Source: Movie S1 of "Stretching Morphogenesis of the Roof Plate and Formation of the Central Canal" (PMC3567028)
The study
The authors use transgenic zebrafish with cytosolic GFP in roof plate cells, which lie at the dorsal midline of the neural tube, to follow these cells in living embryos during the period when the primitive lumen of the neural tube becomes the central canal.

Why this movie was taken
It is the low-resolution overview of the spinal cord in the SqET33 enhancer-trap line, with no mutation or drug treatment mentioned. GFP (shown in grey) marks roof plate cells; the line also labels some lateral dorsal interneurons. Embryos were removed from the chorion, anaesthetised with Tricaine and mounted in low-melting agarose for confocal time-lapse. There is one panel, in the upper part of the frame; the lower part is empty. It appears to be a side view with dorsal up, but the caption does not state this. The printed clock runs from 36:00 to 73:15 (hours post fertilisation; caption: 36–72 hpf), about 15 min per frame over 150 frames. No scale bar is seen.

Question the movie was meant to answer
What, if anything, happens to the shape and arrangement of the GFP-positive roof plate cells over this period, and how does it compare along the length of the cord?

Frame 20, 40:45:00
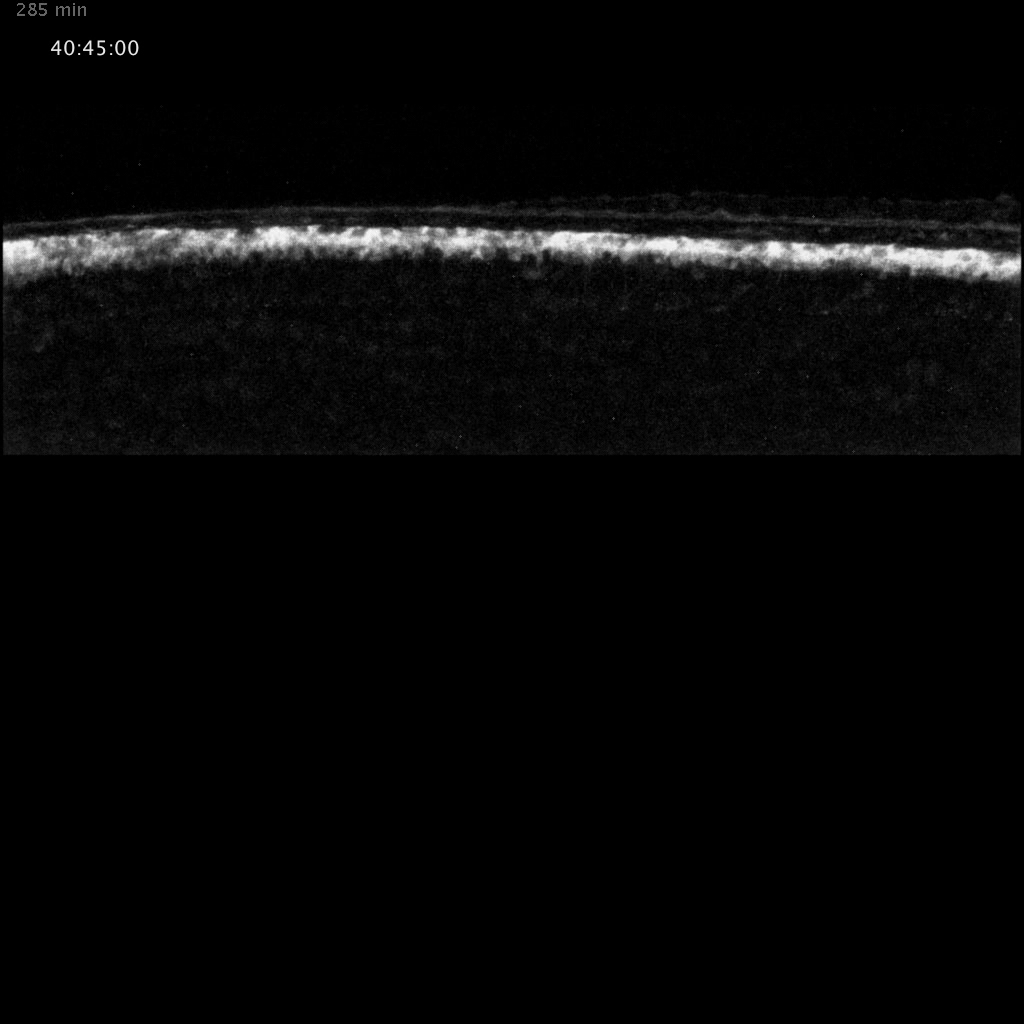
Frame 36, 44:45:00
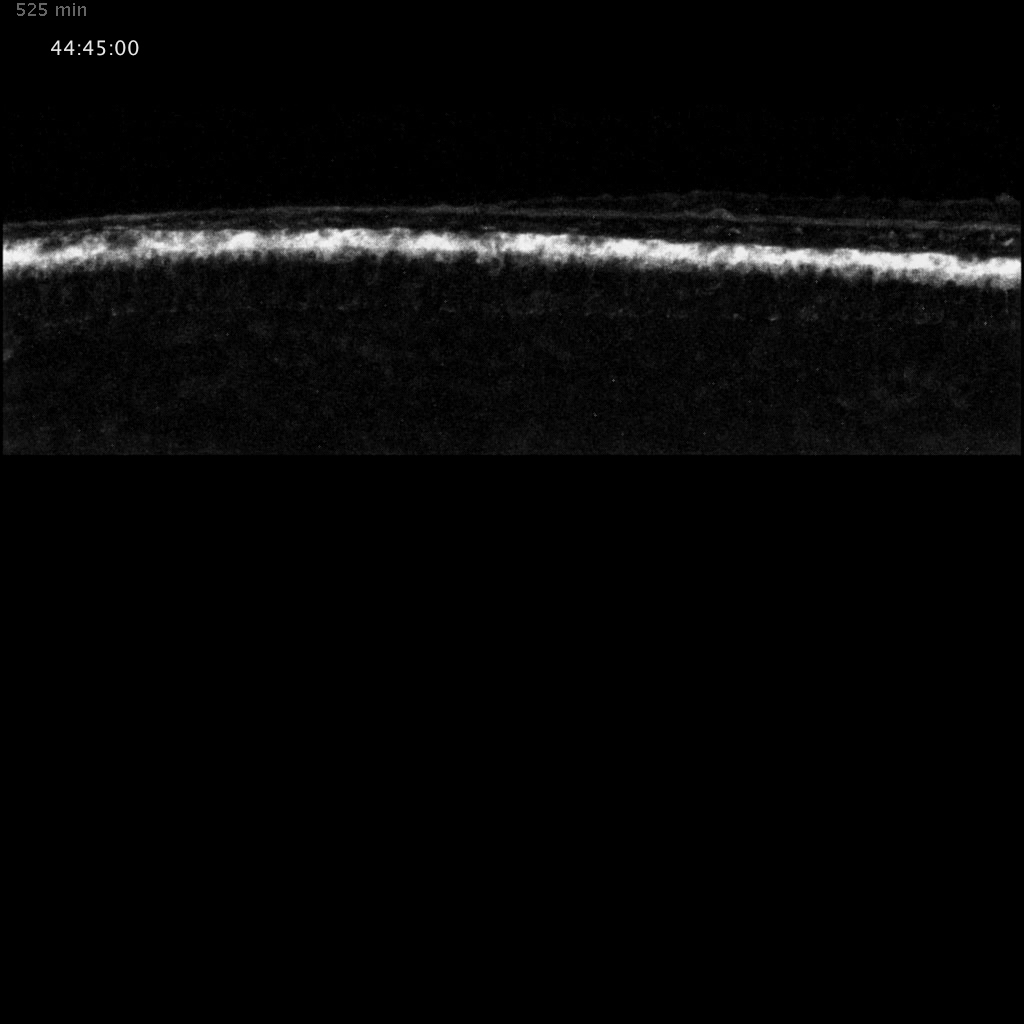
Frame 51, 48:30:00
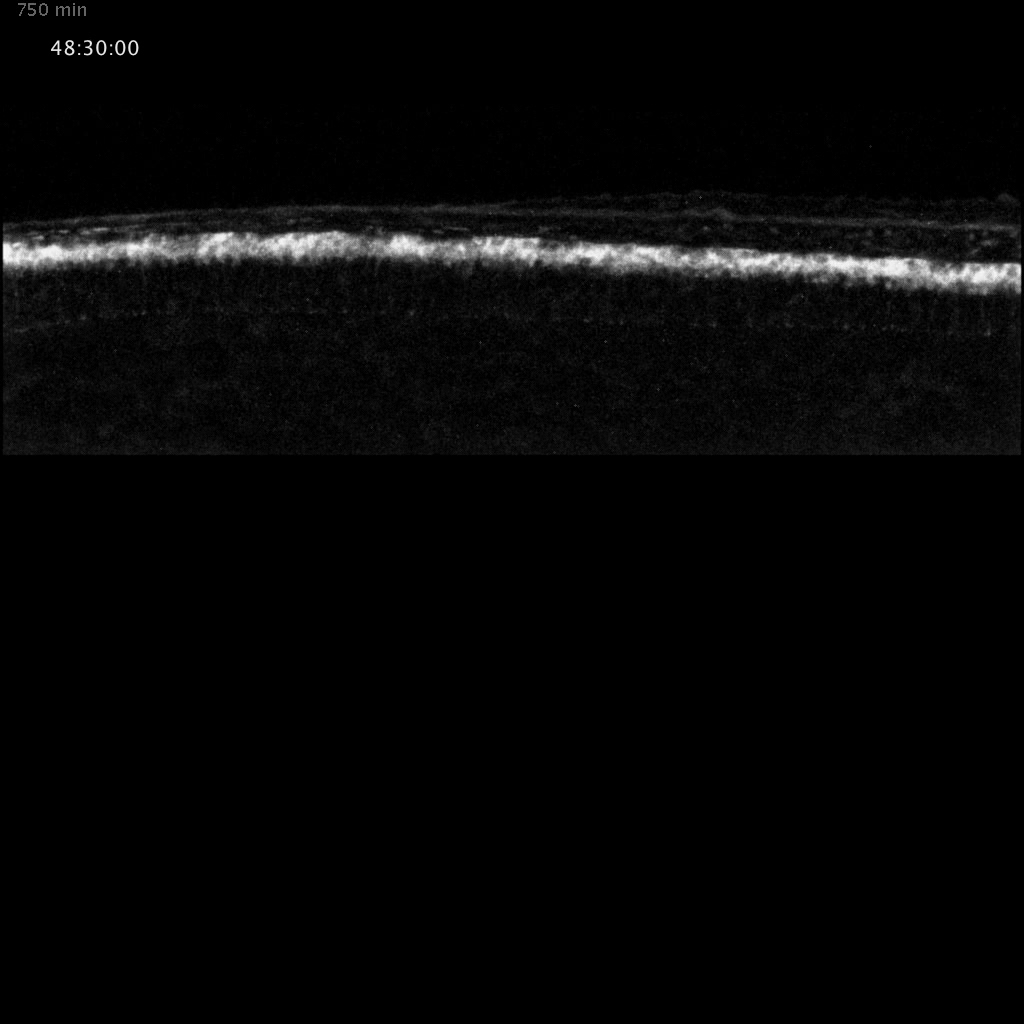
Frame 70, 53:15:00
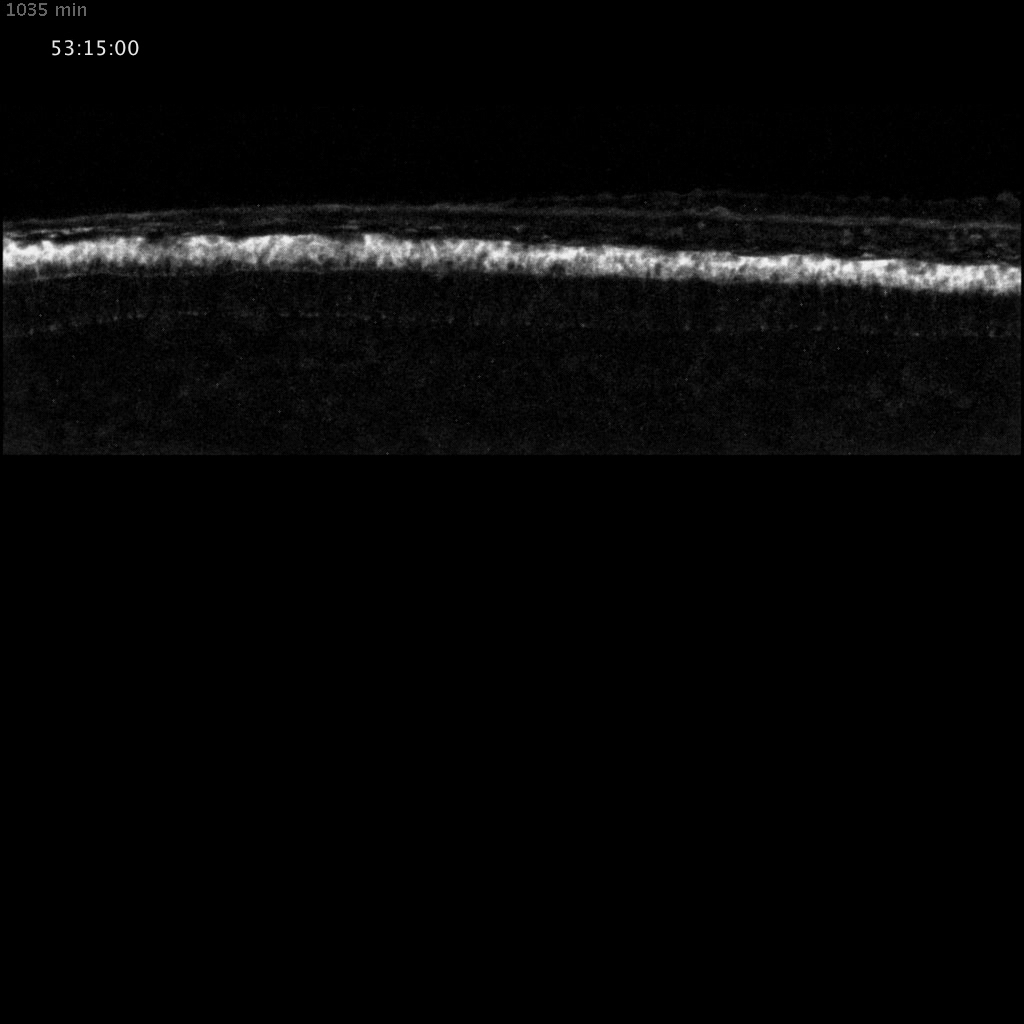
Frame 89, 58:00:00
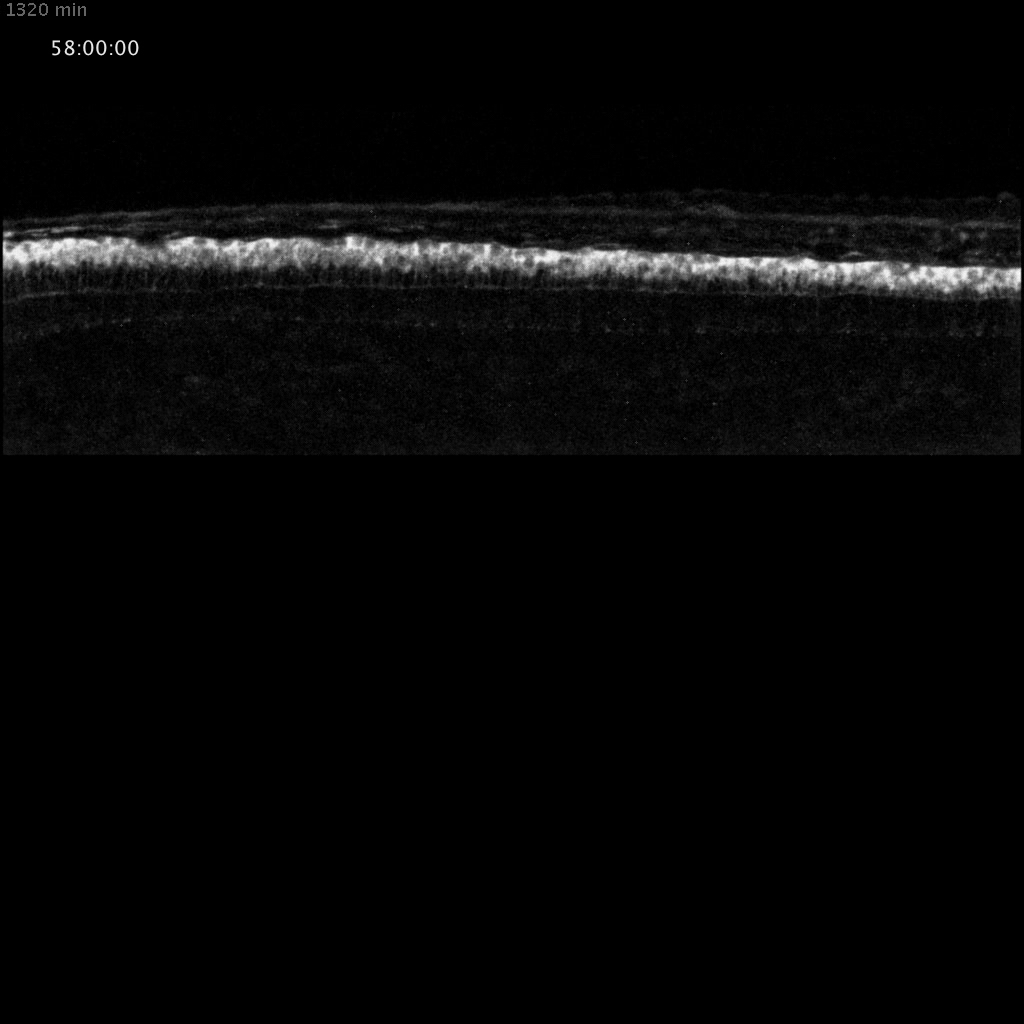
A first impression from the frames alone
A deeper row of GFP dots with faint radial streaks appears before the roof plate stretches, keeps its depth, and fades as the end-foot line nears it. Seen: a weak dotted row forms from about 40:45, sharpens by 48:30, stays parallel to the cap, coexists with the descending end-foot line, and is nearly gone posteriorly by 67:30. It follows a contour similar to the one the end-foot line later takes, including the anterior dip, and the line stops short of it in mid-cord. Inference: it may be a longitudinal interneuron bundle or neurite tips beside the midline. It could also be a faint earlier set of radial processes whose feet mark an apical or basal landmark that predicts how far the lumen roof retreats. The background names lateral interneurons but does not explain a periodic row at constant depth that later fades.

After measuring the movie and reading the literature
Faint GFP dots along the cord's underside
In one fish embryo, while the roof cells of the spinal cord stretch downward, a faint row of glowing dots that moves with the cord sits below them, probably at the cord's lower edge, though which cells make it is untested.

What cannot be settled comes first: this is a projected movie of one embryo, with no z-stack, scale bar or second label, so the row's depth from the midline and its cell type are untested.

As the zebrafish neural tube lumen closes, GFP-bright roof plate cells send processes ventrally and their end-feet form a descending line. The first reader noticed a weaker, deeper row of dots. It is there: a distinct peak in 7 of 7 printed blocks at 46 h, with more dots than a control band in 4 of 4 windows. Dots persist for hours. Faint streaks rise above them at 48-57 h and none continue below, but they are not detectable at 36-39 h.

Two details need correction. The row sinks 10-14 px in the image in anterior and mid-cord; its distance from the dorsal edge is only roughly constant, within 6 px in 4 of 8 blocks and 8-11 px in the rest. And it only partly fades: the middle and posterior weaken, the anterior hardly does, although the final gap to the end-foot line is similar everywhere.

What is it? The dots shift with the roof plate by about 100 px in 4 of 4 blocks while skin barely moves. One of 4 blocks below the row moves too, so a notochord surface is not excluded. The end-foot line stops at 0.62-0.75 of row depth in 8 of 8 blocks, near the two thirds of tube diameter stated by the authors. I infer the ventral rim of the cord. Weak GFP in floor plate or glial end-feet would fit Figs 1K and 2S; ventrally crossing interneuron axons seen end-on fit the dots about as well.

Does the row predict where the lumen roof stops? Its depth and the line's final depth do correlate along the cord (r about 0.97 over 8 blocks), but both taper from head to tail, and before stretching the row varies far less than the line's final depth. In a Zic6 morphant a similar row lies beneath gaps where roof plate processes fail to reach down (Fig. 6B). A causal role is untested and unlikely.

The paper does not mention the row, but Fig. 6A and 6B show it unlabelled. Movie S2 is uninformative. The nearest other work describes a floor plate that changes little while the roof stretches. The row is real but probably an ordinary edge of the cord; what is new is only its time course.

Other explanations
(a) Commissural axons of GFP+ dorsal interneurons crossing under the floor plate, seen end-on (about 30%, inside the ventral-rim reading). For: discrete, irregular, persistent dots; labelled interneurons with axons in Fig. 2E,F; CoPA axons cross the ventral midline singly. Against: CoPA pathfinding is largely complete by 31 hpf, before the row sharpens. Untested: no axon label.

(b) Apical floor-plate / ventral lumen surface (about 13%). For: late second upper peak, floor plate under the canal in Fig. 2S. Against: the main row is 1.3-1.6 times end-foot depth.

(c) Dorsal notochord surface (about 8%). For: faint outline in Fig. 1K; it would also move with elongation. Against: streaks rise above the row, none below.

(d) Longitudinal interneuron bundle (about 5%). Against: separate dots, not a fibre.

(e) Landmark that governs how far the lumen roof retreats (about 5%, a mechanism rather than a place). For: final line depth and row depth vary together along the cord (r about 0.97 over 8 blocks, computed by hand from the a check table), and row depth at 48 h relates to final line depth (r about 0.85). Against: both taper from head to tail, which alone gives this; at 48 h the row spans only 71-80 px while the line ends at 39-67 px; in Fig. 6B the row persists where roof plate processes fail to reach down. A causal role is untested.

(f) Artefact (about 2%). Against: motion, persistence, below-row controls. About 7% is left for something not listed.

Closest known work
Nearest: PMC3567028 (opened, full text), same line; Fig. 6A,B contain a similar row and Fig. 2S shows the floor plate in a sister line. Left as new: only the time course of the row, its movement with the cord and its partial late fading, in one embryo.

PMC5717339 (opened, passages): foxj1a:GFP zebrafish; floor plate GFP from 24 hpf, roof plate from 48 hpf; roof plate stretches and floor plate changes little to 72 hpf. Same: a stable ventral structure beneath a descending roof. Differs: sections, another reporter, no dotted row in the passages read.

PMC5154073 (opened, passages): CoPA axons cross the ventral midline; different label and earlier stage.

PMC7904751 (opened, passages): Tg(ET33-mi2a), GFP in SCO, FO and floor plate (Methods list roof plate and SCO); related-named line, insertion in prom1a.

PMC8395932 (opened, passages): review of roof plate stretching with little floor plate change.

PMC7108746 (not opened, abstract only): dorsal collapse in mouse and chick.

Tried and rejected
Noise: rejected by dot counts above control in 4 of 4 windows and by persistence. Skin or static reflection: rejected by motion. Fading caused by the approaching end-foot line: not supported, since the final gap is similar along the cord (19-30 px) but the anterior row hardly fades. Cell identity from spacing: not usable (CV 0.41 for dots, 0.30 for the palisade). Movie S2: no row found, uninformative. Searches for a description of this row found none. My earlier wording that the row does not predict where the line stops was too strong and is withdrawn: the two depths correlate over 8 blocks, with a head-to-tail taper as the plain cause.

